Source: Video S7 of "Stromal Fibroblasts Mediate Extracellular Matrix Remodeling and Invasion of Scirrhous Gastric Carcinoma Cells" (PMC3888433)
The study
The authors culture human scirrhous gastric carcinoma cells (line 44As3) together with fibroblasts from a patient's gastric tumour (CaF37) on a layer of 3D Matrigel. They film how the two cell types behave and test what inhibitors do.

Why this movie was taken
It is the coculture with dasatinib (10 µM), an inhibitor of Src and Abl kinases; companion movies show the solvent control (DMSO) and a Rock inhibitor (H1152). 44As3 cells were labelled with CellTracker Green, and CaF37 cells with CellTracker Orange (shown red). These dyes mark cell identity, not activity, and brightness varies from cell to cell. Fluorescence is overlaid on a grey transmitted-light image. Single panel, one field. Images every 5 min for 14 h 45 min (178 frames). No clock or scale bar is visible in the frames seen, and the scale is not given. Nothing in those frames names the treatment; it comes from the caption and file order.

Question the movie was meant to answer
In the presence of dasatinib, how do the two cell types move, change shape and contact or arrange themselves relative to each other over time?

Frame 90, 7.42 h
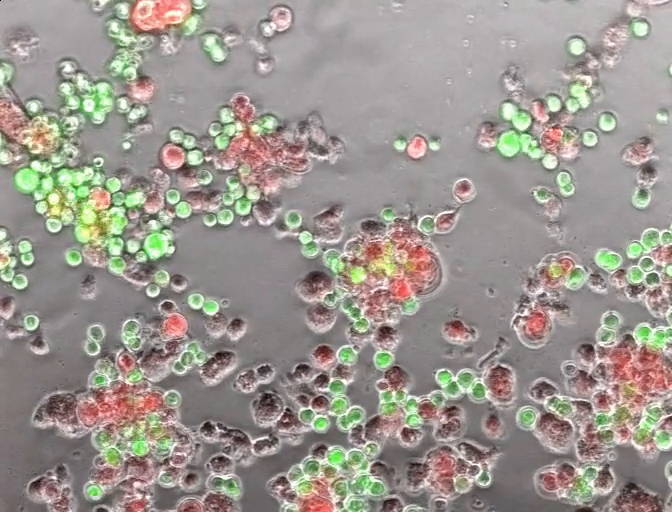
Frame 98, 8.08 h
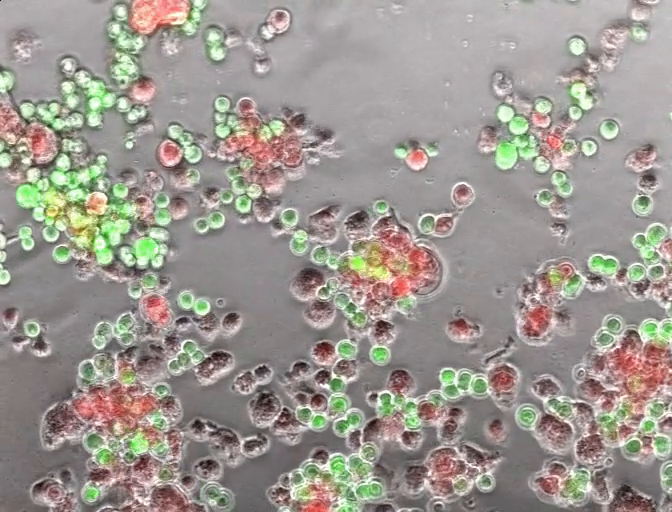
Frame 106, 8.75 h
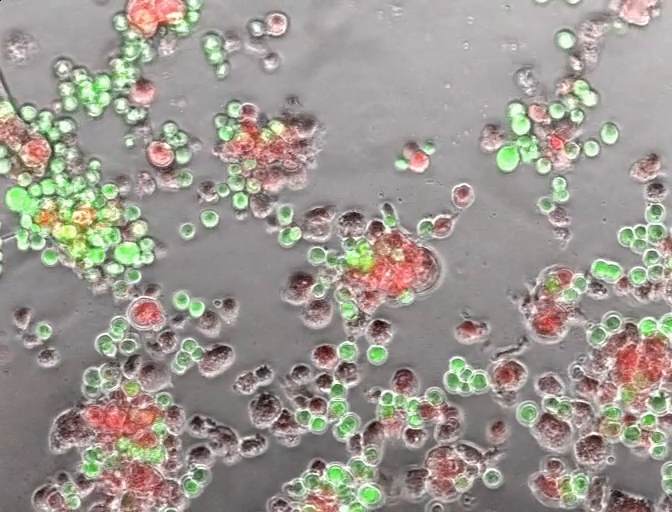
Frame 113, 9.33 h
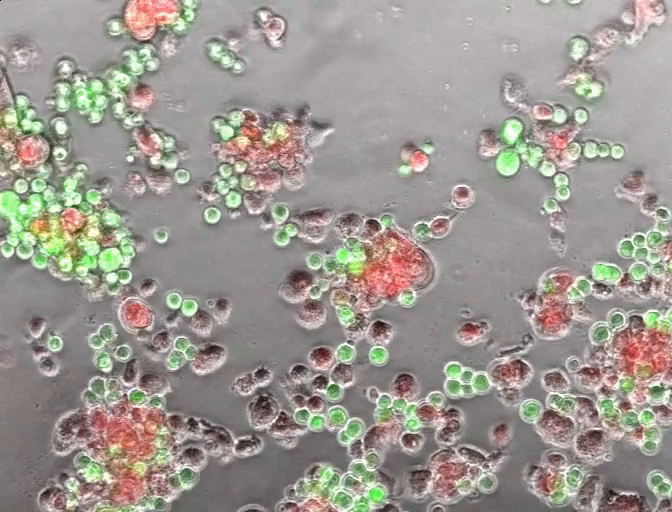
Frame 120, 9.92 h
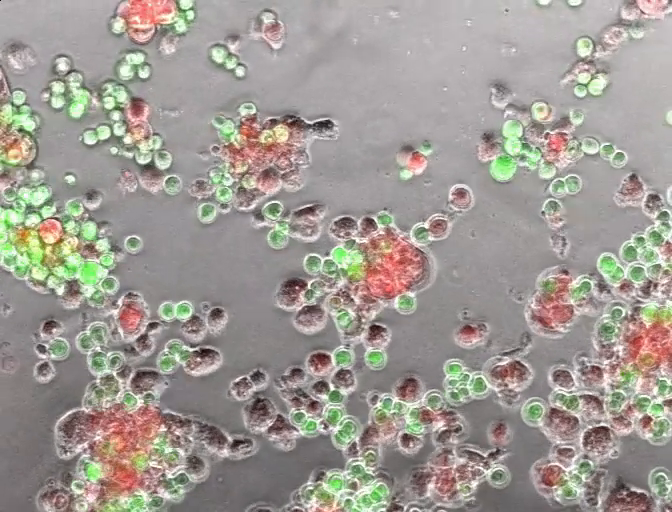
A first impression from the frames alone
Taut cords at the field edge appear hours before the first obvious cluster-to-cluster link. Seen: a thin, straight line runs from beyond the left edge to the upper-left fibroblast mass from about 7 h to 9.3 h. Another fine line meets the left-hand group from the edge at about 8.0-8.8 h. The group then moves out toward that edge, and later a large smooth-contoured fibroblast mass lies at the border. Inference: off-field fibroblasts already form tensile cords under dasatinib and pull this group. If so, the summary's statement that long processes between clusters appear after 10 h holds only for the field centre. The block of elongation would then be patchy in space, and part of the gain in open gel would be export from the view.

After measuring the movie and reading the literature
One early thread and a misread cluster edge
In one film of gastric cancer cells and fibroblasts under dasatinib, one fine thread reaches in from the left edge about three hours before the first clear link between central clusters, and a cell group then leaves leftward, but whether the thread pulls it is untested; a second supposed thread is mostly the edge of a fibroblast mass.

Whether a thread pulled the cells was not tested and cannot be tested here: there is one event in one dasatinib movie, with no beads and no cutting. What can be settled is what the two lines are, and how the nearby cells moved.

The upper line is mostly the edge of a fibroblast mass. Its dark contrast is real (27-58, against at most 1 in open gel), but red lies on one side only: red minus green is 30-42 inside and about zero outside at 6.9-7.9 h, with cell body behind it. For about half an hour near 8.6-9.1 h little red lies behind it, so a thin process is possible then. It points up and left, unlike the travel.

The lower line is a genuine fine process, clear at 7.9-8.25 h and 8.75 h with a score of 40-49, where the known central link later scores 35-54. Packed cells can score 27-30, so fainter frames rest on the eye. It meets a pair of green cells that merge with the left group at about 8.3 h, roughly 3 h before the central link.

The motion fits pulling only in part. All 10 of 10 tracked cells of the group go left and down, but 6 of 10 lie within 15 degrees of the process axis, and the median heading is 33 degrees below leftward against 20-25 for the process. In 5 of 9 cells leftward motion crosses threshold before the process is visible, though two of those calls are weak. All 13 of 13 central cells also go left, more slowly; none of 18 moving comparison cells matches the axis. Drift is excluded by nearly still gel. A larger off-field mass drawing the group by contact and contraction explains this at least as well.

Export is real but not isolated. The left 30% of the field gives about 43% of the gain in open gel after 7.6 h, while red area falls everywhere, so compaction and fading contribute. DMSO aggregates leave the view as well.

The edge is not special: single spindle and rod-shaped cells appear inside the field from 5-6 h. Processes join clusters earlier in 3 of 3 comparison movies, by eye.

The source paper already says that fibroblast protrusions draw clusters together and that dasatinib spares contraction, with foci at about a quarter of control. Elongation without Src is in print. What remains is one late process in one field: a caution for reading the movie, and no new mechanism.

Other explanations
(1) General contact and compaction with the off-field mass, the process incidental: the leading single account, about 50%. Early onset in 5 of 9 cells and continued travel support it.
(2) Lower line is a passive retraction fibre left as edge cells at x 0-15 withdraw at frames 86-95: about 35%. It overlaps with (1). It is exposed as those cells recede.
(3) Upper line is a separate tensile cord throughout: about 10%. One-sided colour and an axis 50-75 deg up-left argue against; frames 104-110 leave room.
(4) Gel creases, fibres or debris: under 5%. The lower line ends on cells; the upper moves and turns with a red mass.
(5) Stage or gel drift: under 5%.
(6) Incomplete block confined to the edge: not supported. Short spindles stand on the central cluster at 5.3-7.3 h and a rod-shaped cell lies at lower right from about 6 h (by eye, single cells and not cluster links).

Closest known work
Nearest: PMC3888433 (source; passages and most figures opened). Same: fibroblast protrusions draw clusters together, and contraction survives dasatinib. Left as new: only that one process to a group is seen at 7.8-8.9 h in Video S7.
PMC7912711 (opened, passages): fibroblasts given a Src inhibitor, or lacking Src kinases, still elongate into symmetrical spindles; on glass, no coculture, no towing.
PMC6590889 (opened, passages): activated fibroblasts scaffold coalescence of breast cancer aggregates in Matrigel; no Src inhibitor in the passages read.
PMC2764386 (opened, passages): fibroblast protrusion and retraction pulls collagen; no tumour cells or dasatinib there.
PMC3594227 (opened, passages): active Src lengthens protrusions of tumour cells; different cell type.

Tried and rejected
A first ridge detector found nothing and was rejected because it was never shown to find a known line. Two line-search runs crashed; the fixed one finds the known link and little in open gel. Tracks pinned at the image border and low-correlation debris tracks were not used. Whole-field displacement maps were noisy in packed cells. The frame 104 side-colour value at 10 px falls outside the image. My first draft put the process as load-carrier at 35% from two hand-seeded cells; ten tracked cells with four comparison groups weakened the direction and onset match, so it is now 20%. No scale is given, so speeds stay in px/h.

